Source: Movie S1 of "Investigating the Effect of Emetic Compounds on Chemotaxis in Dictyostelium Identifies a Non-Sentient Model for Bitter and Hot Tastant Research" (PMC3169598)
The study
The authors film cells of the social amoeba Dictyostelium discoideum (strain Ax2) in a chemical gradient and test whether compounds known to cause vomiting or taste aversion in animals change the cells' speed, shape or direction of movement within minutes.

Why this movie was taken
It illustrates the standard assay; the caption mentions no test compound. Cells were starved in buffer and pulsed with cAMP for 5 h, then placed in a Dunn chamber, where a gradient of the chemoattractant cAMP (5 µM source) was left to form for 30 min before recording. Single panel, greyscale light microscopy at 40x, with no fluorescent marker described. The caption says computer-generated cell outlines are used for measurement; it is unsure whether they are drawn in these frames. One image every 6 s for 15 min (150 frames). No clock or scale bar is visible in the two frames seen.

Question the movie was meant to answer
How do the cells behave in a cAMP gradient over 15 min, in speed, shape and direction of movement, and does this change with time?

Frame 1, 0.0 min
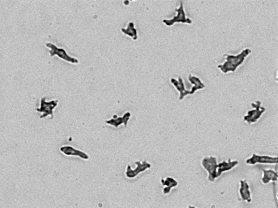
These are starved Dictyostelium amoebae, which respond to hunger by switching from solitary feeding to aggregation. In other work, five hours of cAMP pulses induce the receptor cAR1 and its signalling partners. Receptors all over the surface sense cAMP, and G proteins relay small front-to-back differences to Ras and PI3K, so that Arp2/3-driven actin pushes out pseudopods on the up-gradient side while myosin II contracts the rear and suppresses side protrusions. The assay asks whether a 5 µM source, after 30 min of gradient formation, makes these cells elongate, speed up and share a heading.

At the start the population is developed but unevenly polarised. Several cells are slender, with one long axis, as expected of aggregation-competent amoebae, whereas others carry three or more competing projections, and one has spread into a thin, pale fan, probably a broad lamellar front. Long axes point in different directions, so no common heading shows yet, although a single still cannot tell front from rear or reveal speed. Most cells are separate; a few touch, perhaps by chance or through early cell–cell adhesion. None is rounded up, so they look attached and healthy. The source's direction must be inferred from later movement.

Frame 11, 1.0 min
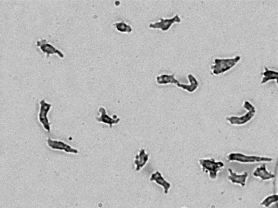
Most of these amoebae are now climbing the gradient, because they move toward the same side of the field while fixed specks stay put. The source therefore probably lies opposite the edge where new cells enter. The long slender cell advances nearly half its length in this minute without changing axis, and others keep broad, ruffled fronts and narrow tails, as expected if actin drives the front and myosin II retracts the rear.

Less polarised cells steer by choosing among protrusions. The star-shaped cell resolves into one rod lying across the shared heading, while a compact cell extends an up-gradient pseudopod from about 0.7 min and becomes a crescent, its other end still hooked. Some neighbours lag or turn, so alignment is incomplete. Two cells stay joined tip to tail while moving, perhaps early streaming.

The pale fan draws in against its darker neighbour until the two form one compact cluster, so its outline alone no longer tells one cell from two.

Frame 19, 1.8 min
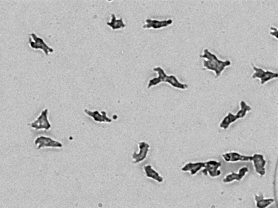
The amoebae keep climbing, and the main activity is now steering by splitting and selecting pseudopods. Several fronts fork while the cells advance: the leader of the joined pair raises one branch, then adds a second beside it, making a Y. In other Dictyostelium work, new pseudopods arise mostly by splitting of existing ones, and when two compete the one better aligned with cAMP is usually kept (PMC2729408); that probably applies here. The rod lying across the shared heading sends a broad protrusion from its up-gradient flank at about 1.7 min, turning without first moving along its long axis.

The long cell slows: its front nears the cell ahead, pauses and broadens, while its tail keeps shortening, so it contracts. A follower reaches that tail and stays in contact, whereas the earlier pair's follower straightens its hook. These head-to-tail contacts fit early streaming, though crowding could also cause them.

The compact cluster ahead of it resolves into two parts linked by a narrow neck, so it was probably two overlapping cells. The crescent also straightens and develops a waist from about 1.6 min, although it began no larger than an ordinary cell.

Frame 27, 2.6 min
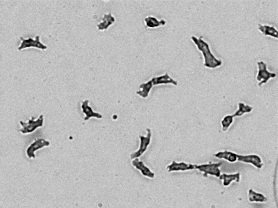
The amoebae continue up-gradient in cycles of protrusion, retraction and selection, so guidance persists while speed varies from cell to cell. The Y-shaped leader withdraws one branch by about 2.1 min, keeps the other as its front, then broadens it again, which supports choice among pseudopods. The large cell with several projections consolidates into one long axis, probably as myosin II suppresses losing fronts.

The former crescent narrows at its waist and becomes a dumbbell, its two lobes joined by a thin neck by 2.6 min. Since the whole figure is about the size of one ordinary cell, it may be one cell coming apart, by late cytokinesis or by rival fronts pulling on it, although two small overlapping cells would look similar.

The long cell's blunt front stalls until about 2.3 min, then pushes out a tapered pseudopod. Ahead of it, the two bodies elongate with only a narrow link between them, strengthening the two-cell reading; another amoeba touches the rear one, forming a short chain compatible with early streaming. Not every contact is head-to-tail: a different, crescent-shaped cell stretches across the gradient, its lower end meeting a neighbour's front while its other end extends a thin process.

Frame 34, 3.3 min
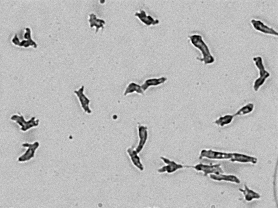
The amoebae keep moving up-gradient, but their contacts are proving changeable, which weakens the streaming reading for part of the group. In the short chain, the front cell advances and forks while the one behind hardly moves, so their neck is drawn into a fine thread. That supports two bodies; the thread could be adherent membrane pulled between them or a late cytokinetic bridge. The dumbbell's neck also thins to a thread, and each of its lobes is only a little over half the size of an ordinary cell, which favours one cell coming apart there.

The chain's third cell elongates from a compact, cornered shape into a rod and slides along the middle cell's flank, not behind its tail. By contrast, the long cell extends its front well forward while its follower stays in line.

Selection among pseudopods continues both ways. A three-pronged cell withdraws its rear arm by about 3.0 min and becomes a slender rod, whereas two cells at the leading side open into deep forks. The crescent's thin process fills out into a blunt front as its opposite end draws in, so a protrusion across the gradient can win, at least briefly.

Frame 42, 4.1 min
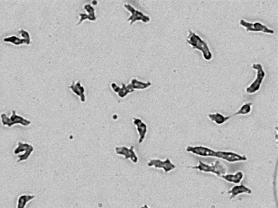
The amoebae keep climbing the gradient, and two contacts now give way, showing that cell–cell attachments can yield to guidance. The thread between the short chain's front and middle cells thins, is barely visible by 4.0 min and is discontinuous at 4.1 min, leaving a fine spike on the middle cell. The front cell's rear hardly moves until about 3.8 min while its deep fork collapses; it then advances behind one broad pseudopod. Release of the tether may have helped, but so could consolidation of its front. The thread may have been an adhesive tether or a late cytokinetic bridge; nothing here marks which.

The crescent and its neighbour also part: the crescent shortens, while the neighbour builds a new up-gradient front at its upper end, so pseudopod choice turned it out of the contact. Not all links fail. The long cell and the earlier joined pair keep their followers, still compatible with early streaming. The dumbbell's thread lengthens as its leading half moves on and its rear half stays; with two such small halves, it is the better candidate for one cell dividing.

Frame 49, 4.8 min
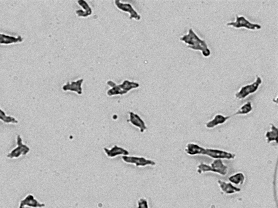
The amoebae keep climbing the gradient, but contact still does not mean coordinated movement. In the slender tip-to-tail pair, the leader's front stalls and broadens while its body bunches up and the follower keeps advancing, so their junction shifts up-gradient. The follower probably still has a polarised front while its leader reorganises its own. A separate cell loses its side projections, narrows into a rod and reaches another's tail by about 4.6 min. This new head-to-tail contact fits early streaming, although a shared heading alone could cause it. Nearby, the follower behind the pale fan separates and becomes compact.

The dumbbell's two small halves stay tethered: the leading one extends an up-gradient pseudopod from about 4.6 min while the rear one scarcely moves, so crawling probably stretches the thread between them. In other work, wild-type Dictyostelium on a surface may need such traction to finish dividing (PMC5735089). Another cell widens and splits its front while its knob-like rear lags, probably because rear detachment is slow. Elsewhere, a forked cell resolves into one axis, and a cell lying across the gradient turns by extending a new front from its flank.

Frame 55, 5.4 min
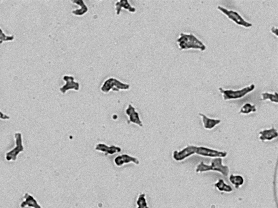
The amoebae hold their up-gradient heading, and one figure completes what was probably the fission of a single cell. The dumbbell's thread breaks between 5.1 and 5.2 min. Its two halves differ little in size and together match the compact cell of the first minute, which favours late cytokinesis, or traction-driven splitting as seen in large multinucleate Dictyostelium (PMC5735089), over two full-sized cells parting. Nuclei are not visible, so the two cannot be separated. Both products become compact rather than advancing quickly.

Other contacts sort into lasting and transient ones. The long cell's leader changes from a stalled, blunt front to an extended pseudopod from about 5.0 min, and its follower stays in line, the strongest case here for early streaming. In the newer head-to-tail pair, the follower's front slips beside its leader's tail, rounds into a knob at about 5.2 min and is drawn back as the leader moves clear. The pair joined since the start instead overlaps and folds into one arched outline by 5.4 min.

Pseudopod selection does not simply favour size: a forked cell extends its initially thinner branch and resorbs the thicker one by about 5.3 min. Elsewhere, a lagging knob-like rear is absorbed into its cell's tapered tail.

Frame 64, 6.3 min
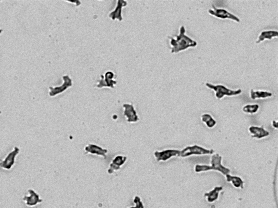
The amoebae still head up-gradient, and the interval separates cells that finish choosing a front from those that stall while several compete. A three-pronged cell resolves into a rod by about 6.0 min and moves on, whereas the pale fan keeps three arms and hardly shifts, probably because its fronts or adhesions pull against one another. Its pallor fits a thin, spread body.

The long cell's leader raises a side pseudopod at about 5.6 min, resorbs it by about 6.0 min and pushes its original front ahead. It outpaces its follower, so their junction thins to a neck without parting. Behind the fan, a rounded cell extends a front onto its rear arm, another head-to-tail contact that proximity alone could explain.

Selection is not always quick. The large cell grows a tall projection across the gradient from about 5.7 min, and another cell forks its front. The arched pair bunches up beneath a rounded, dark-rimmed lobe and makes little headway; the lobe may be one partner riding over the other, or a pseudopod lifted off the substrate.

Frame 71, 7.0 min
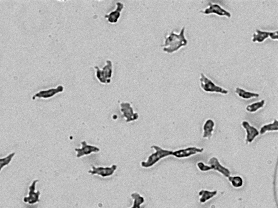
The amoebae keep climbing the gradient, and several now settle on one front. The crescent-shaped cell straightens into a slender rod and advances a little over half a body length, while a three-armed cell absorbs its side projection by about 6.6 min and proceeds behind a broad front. The large cell's projection across the gradient withers to a spike as its body spreads thinly up-gradient, so this front was probably outcompeted. The arched pair resorbs its dark-rimmed lobe by about 6.8 min, then raises two prongs across the gradient, showing that recovery need not restore heading at once.

The long cell's leader forks from about 6.8 min, yet its follower keeps pace despite the thin neck, still favouring early streaming. The pale fan withdraws its cross-gradient arm, but its up-gradient arm rounds into a knob and gains no ground. Its follower rounds up while staying attached, so it probably loses polarity for now; adhesion alone does not produce following.

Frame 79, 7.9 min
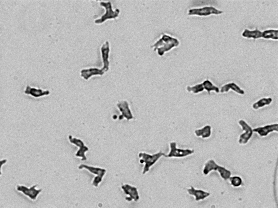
The amoebae keep moving up-gradient, but several lose a settled axis and rebuild it. A tapered cell rounds into a thick, dark-rimmed body with fine side spikes by about 7.4 min, then sends a new front straight up-gradient; its follower closes the gap. Another becomes star-shaped at about 7.6 min and is elongating again by 7.9 min. Guidance probably survives this loss of shape because receptors still sense cAMP all round the surface. The small leading cell left by the earlier split, an oval lying across the gradient, likewise turns by extending a flank pseudopod.

The arched pair opens into an L whose arms are each nearly a cell long and joined by a thin corner, so its two bodies come apart again after overlapping, each with its own front.

The long cell's leader forks and barely advances, while its follower raises a side projection and their link becomes very fine, weakening the coordinated streaming reading. The fan absorbs its knob, but its rounded follower stays put, supporting lost polarity.

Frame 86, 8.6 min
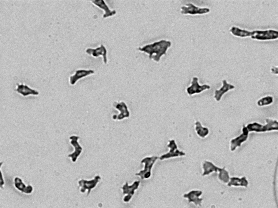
The amoebae keep heading up-gradient, and several contacts resolve. The L-shaped figure's corner thins to a thread and parts between 8.1 and 8.3 min, ending a link held since the start of the recording; each nearly equal half keeps moving and reshaping. Two long-attached cells or one large cell finishing fission would both fit.

A V-shaped cell shows pseudopod choice producing a follower: its lower arm extends from about 8.3 min while its upper arm shrinks into a dark knob, probably a contracting rear, which a neighbour's front meets and keeps touching. A joined pair entering from the down-gradient side advances as a unit, the better evidence for early streaming. The long cell's leader only swings across the gradient, its follower still attached by a fine link.

The fan's rounded follower was not permanently unpolarised: it elongates after 8.1 min, but protrudes first on its down-gradient side, so its recovery is not yet guided. The fan itself stays put, drawn into two pale lobes.

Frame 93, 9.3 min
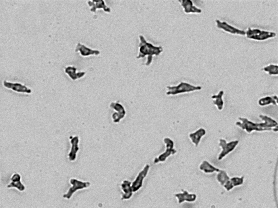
The amoebae keep moving up-gradient, but reorientation by pseudopod choice runs unevenly across the population. A compact cell grows a second protrusion from its up-gradient flank at about 8.8 min and absorbs the cross-gradient arm by about 9.1 min. A three-pronged neighbour gathers into one axis with a tapered rear, advances, then forks its front. By contrast, the large cell draws in its spread body and becomes a star of competing arms, probably having lost a dominant front, while the crescent and a rod lying across the gradient make little headway.

Contacts diverge too. The V-shaped cell pulls away from the neighbour touching its rear by about 9.1 min, so that contact was transient. The long cell's leader straightens and meets the cell ahead as its thread to the follower disappears by about 9.3 min, further weakening its streaming reading. The pair near the down-gradient edge stays joined as its leader stretches forward, remaining the better candidate. The fan's follower now protrudes up-gradient along the fan's rear lobe, suggesting that guidance is returning.

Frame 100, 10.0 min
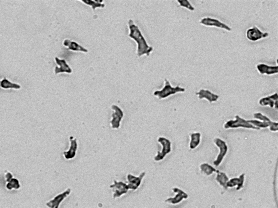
The amoebae keep moving up-gradient, but several now gain a single axis without yet gaining a heading. The large star-shaped cell absorbs its extra arms by about 9.7 min, becoming a thick rod set steeply across the gradient. A three-armed cell likewise becomes a bent rod and barely advances. Polarity and guidance thus seem partly separable: actin and myosin can settle on one axis before cAMP bias turns it. By contrast, a small cell lying across the gradient protrudes from its up-gradient flank and lengthens along the gradient by 10.0 min.

The tip-to-tail pair near the down-gradient edge, which looked like early streaming, separates by about 9.5 min. Its leader advances while its former follower rounds up, probably losing polarity, so that reading weakens. A neighbouring group stays connected as its front cell stretches forward. The long cell's former leader bunches up against the cell ahead, and the fan still hardly moves; its follower extends a cross-gradient arm, so its guidance remains unsettled.

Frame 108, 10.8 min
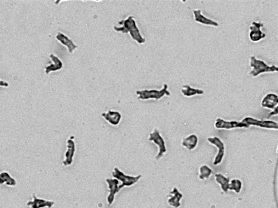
The amoebae keep moving up-gradient, and two that had an axis without a heading begin to regain guidance. The large cross-gradient rod grows a branched pseudopod from its upper end, toward the source, from about 10.5 min. The bent rod rounds up by about 10.7 min, then extends a small up-gradient point. This supports axis formation preceding cAMP-biased turning, though neither has clearly advanced yet.

A three-pronged cell reaches its heading by another route: its body flows forward past a nearly stationary side projection, which ends up at the rear behind a broad front, probably held by adhesion. The crescent instead stays across the gradient while its lower arm thins.

The fan's two lobes draw apart and their neck thins to a faint thread by about 10.7 min, still unbroken. Because the fan was one continuous spread body a few minutes ago, fission of one cell is a good candidate, though two overlapping cells are not excluded. Its follower rounds up again. The connected group on the down-gradient side straightens into a file as its leader advances, the best current case for early streaming.

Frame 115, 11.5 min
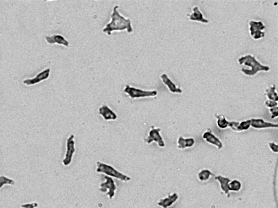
The amoebae keep moving up-gradient, and two cells that lay across it resolve differently. The crescent abruptly withdraws its lower arm between 11.1 and 11.3 min, becoming a short rod behind its up-gradient end; myosin-driven contraction or sudden release of adhesion could explain that speed. The large rod instead spreads from about 11.0 min into a thin, three-cornered sheet that shifts up-gradient, so its turn comes through a broad lamella, probably branched actin, rather than one slender front. The formerly rounded bent cell lengthens but barely advances.

The cell dragging a side projection absorbs it by about 11.1 min and gains a tapered tail, supporting delayed rear release. Near the down-gradient side, another front opens into two curved arms that both persist, so selection there is unfinished.

The file's leading end stalls and contracts into a knob on a narrow neck, weakening the case for coordinated streaming. The fan's front lobe rounds up while its rear lobe keeps the rounded follower; a fine thread still joins the lobes, so their separation is incomplete.

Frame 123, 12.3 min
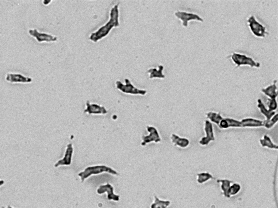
The amoebae keep moving up-gradient, and two broad, unfinished fronts are quickly resolved. The cell with two curved arms withdraws the lower one between 11.6 and 11.8 min and tapers behind the survivor. The large three-cornered sheet gathers into a thick bent rod whose up-gradient end lengthens, probably as myosin II contraction replaces the spread lamella with one axis.

The file revives: its leader pushes a new front past the stalled knob from about 11.8 min, its followers close up, and a cell from the neighbouring cluster meets its tail by about 12.2 min, restoring the case for early streaming. A dark-rimmed sphere stays where the knob was, so my reading of pure contraction was incomplete; it may be a rounded cell fragment or trapped debris.

Two stalled cells also get free. A compact cell moves off a fixed speck from about 11.8 min, and the rod lying across the gradient, which had touched another speck while gaining little ground, lets go of it by 12.3 min as it turns its foot up-gradient. Both specks have stayed in place since the start, so they are debris; adhesion to them or an attempt to engulf them may have held the cells back. The fan's lobes remain joined by a faint thread.

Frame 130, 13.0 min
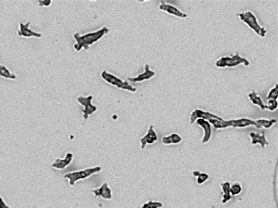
The amoebae keep moving up-gradient, and the file now advances as one unit, strengthening the case for early streaming. Its leader pushes forward behind a thin, pale front that appears by about 12.8 min, probably a lamella. The cells behind close up, the second overlapping the leader's flank, while the last recruit parts from the neighbouring cluster and swings into line.

The dark-rimmed sphere stays fixed until 12.5 min, then vanishes as the second cell's front passes. Passive debris is therefore a poorer explanation unless the cell engulfed it; a rounded lobe reabsorbed into a cell would also fit.

The fan's lobes finally part: their thread is last seen at about 12.5 min and is gone by 12.7 min, leaving a small front cell and a rear body still touching its rounded follower. This is a second likely fission.

The large bent rod straightens by drawing in its rear, then forks its front, so it has largely turned toward the source. A double-pronged cell absorbs its side projection and becomes a smooth rod. By contrast, the cell that left the fixed speck becomes star-shaped and stalls, and the crescent loses its up-gradient foot, staying across the gradient.

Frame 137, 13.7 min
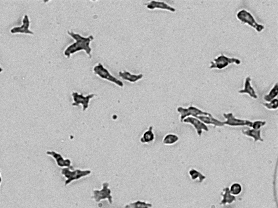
The amoebae keep moving up-gradient, and the crescent beside the file at last turns. It draws in its lower arm and thickens by about 13.2 min, then spreads a broad front toward the source and lies along the gradient by 13.7 min. Rear contraction and a new front probably act together.

The file's leader advances behind a ruffled, forked front while its link to the cells behind lengthens. The third cell raises a side pseudopod from about 13.6 min, and the last recruit rounds into a dark-rimmed body from about 13.3 min. The file is still connected, but it no longer moves as one unit, which tempers the streaming reading. A star-shaped neighbour reaches its tail.

The large rod sprouts flank projections and becomes a four-armed star, so turning toward the source did not lock its polarity. By contrast, a cell with a cross-gradient projection absorbs it by about 13.5 min and becomes a rod. Another breaks from its cluster, then splits its front.

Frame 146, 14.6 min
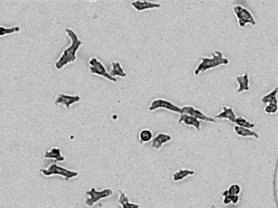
The amoebae keep moving up-gradient, and one rounded cell shows how quickly polarity can be rebuilt. The oval cell below the file becomes a compact, dark-rimmed body, puts out a small protrusion toward the source at 14.0 min, spreads it as a thin pale sheet by 14.1–14.3 min, then flattens into it by 14.5 min. Actin probably drives the sheet, with cAMP choosing its side. Its neighbour rounds into a sphere from about 13.9 min and stays put, perhaps through loosened adhesion or entry into division.

The file breaks behind its second cell by about 13.9–14.0 min. Its leader resolves the fork and stretches ahead with the second cell still attached, while the third lags, then points a narrow front at the second's tail by 14.6 min. Early streaming therefore remains intermittent.

The large star absorbs its down-gradient arms but keeps a long cross-gradient one, becoming a bent rod. A V-shaped cell instead settles into a rod within about 0.3 min and moves on.

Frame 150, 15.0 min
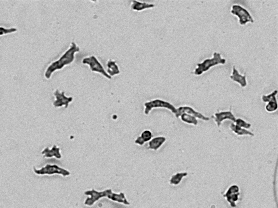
The amoebae end the recording still moving up-gradient, and the sphere begins to regain polarity. A small lobe at its source-side base enlarges from about 14.7 min while its body stays round, which makes entry into division less likely and suggests a rounded cell renewing actin protrusion and grip. The large bent rod draws in its cross-gradient arm as its other end advances, so it settles on one axis, though still oblique to the gradient. A cell with a two-lobed front likewise resolves to one pseudopod by 15.0 min, whereas a tapered neighbour becomes a many-pointed star and stalls.

In the file, the leader advances and turns its front downward with the second cell attached, but the third broadens without clearly rejoining. Elsewhere a follower meets a forked cell's rear by 14.9 min. Guidance thus lasts throughout with no obvious population-wide change, while individual shape and speed fluctuate and streaming stays intermittent.

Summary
Starved Dictyostelium probably senses cAMP through receptors over its whole surface; in other work, these bias Ras/PI3K signalling and Arp2/3-driven actin toward the source while myosin II retracts the rear. No molecule is labelled here. At 0.0 min the cells' long axes are mixed, but by 1.0 min most move toward the same side, and this heading lasts to 15.0 min. They steer mainly by splitting, choosing and withdrawing pseudopods, or by starting a new front from the up-gradient flank (1.8, 7.9, 10.0 min). Cells also lose and rebuild polarity: one rounds up, then spreads a thin sheet toward the source (13.9–14.5 min). Some apparent cell pairs are probably single cells coming apart: a compact cell pinches from about 1.6 min, is drawn into a dumbbell and splits at 5.1–5.2 min, and the pale fan splits at 12.5–12.7 min. Head-to-tail contacts form and fail repeatedly; the best file tightens at 13.0 min and breaks by about 14.0 min, so early streaming is only intermittent.

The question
Largely answered for this field. Direction is steady: in isolated tracked cells, about 95% of one-minute steps point up-gradient, and net displacement along the heading averages about 0.8 of the distance moved in each third of the recording. Speed is a little under half a typical body length per minute and does not fall: relative to the first five minutes it is about 0.97 in the second and 1.15 in the third, differences within the cell-to-cell scatter. The same measurement in the companion movie, where a test compound was added after five minutes, falls to about 0.3 in the last five, so a strong slowing would have been seen here. Shape varies: rods, forks, stars, sheets and rounded bodies coexist throughout, with no lasting trend in elongation. Limits remain: no scale bar, touching cells are left out, cells leave and enter, and without a gradient-free control the movie cannot by itself prove that cAMP sets the heading.

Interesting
1. Polarity and guidance may be separable. The large cell forms one axis across the gradient (9.7–10.0 min), begins turning from 10.5 min, then becomes a star again (13.7 min). Moderate confidence, based on few cells. Image PHcrac-GFP (PIP3) with myosin II-GFP and test whether axis formation precedes alignment of the PIP3 patch.

2. Fine threads join bodies that separate (4.0–4.1, 5.1–5.2, 12.5–12.7 min). In the 5.2 min case the two products together match the starting cell's area, which favours late cytokinesis or traction-driven fission, known in multinucleate Dictyostelium (PMC5735089), over adhesive tethers between two cells; the 4.1 min case stays open. Moderate confidence in fission, low in its type. Film with histone-RFP to count nuclei before and after, and a membrane marker, and compare adhesion mutants.

3. Cells round up for a minute or more, then protrude again (13.9–15.0 min), toward the source in the clearest case. This could reflect temporary loss of adhesion or cortical contraction, possibly triggered by cAMP pulses from neighbours. Moderate confidence in the recovery, low in the cause. Combine LifeAct with interference reflection microscopy and a cAMP FRET sensor, and compare cells lacking adenylyl cyclase A.

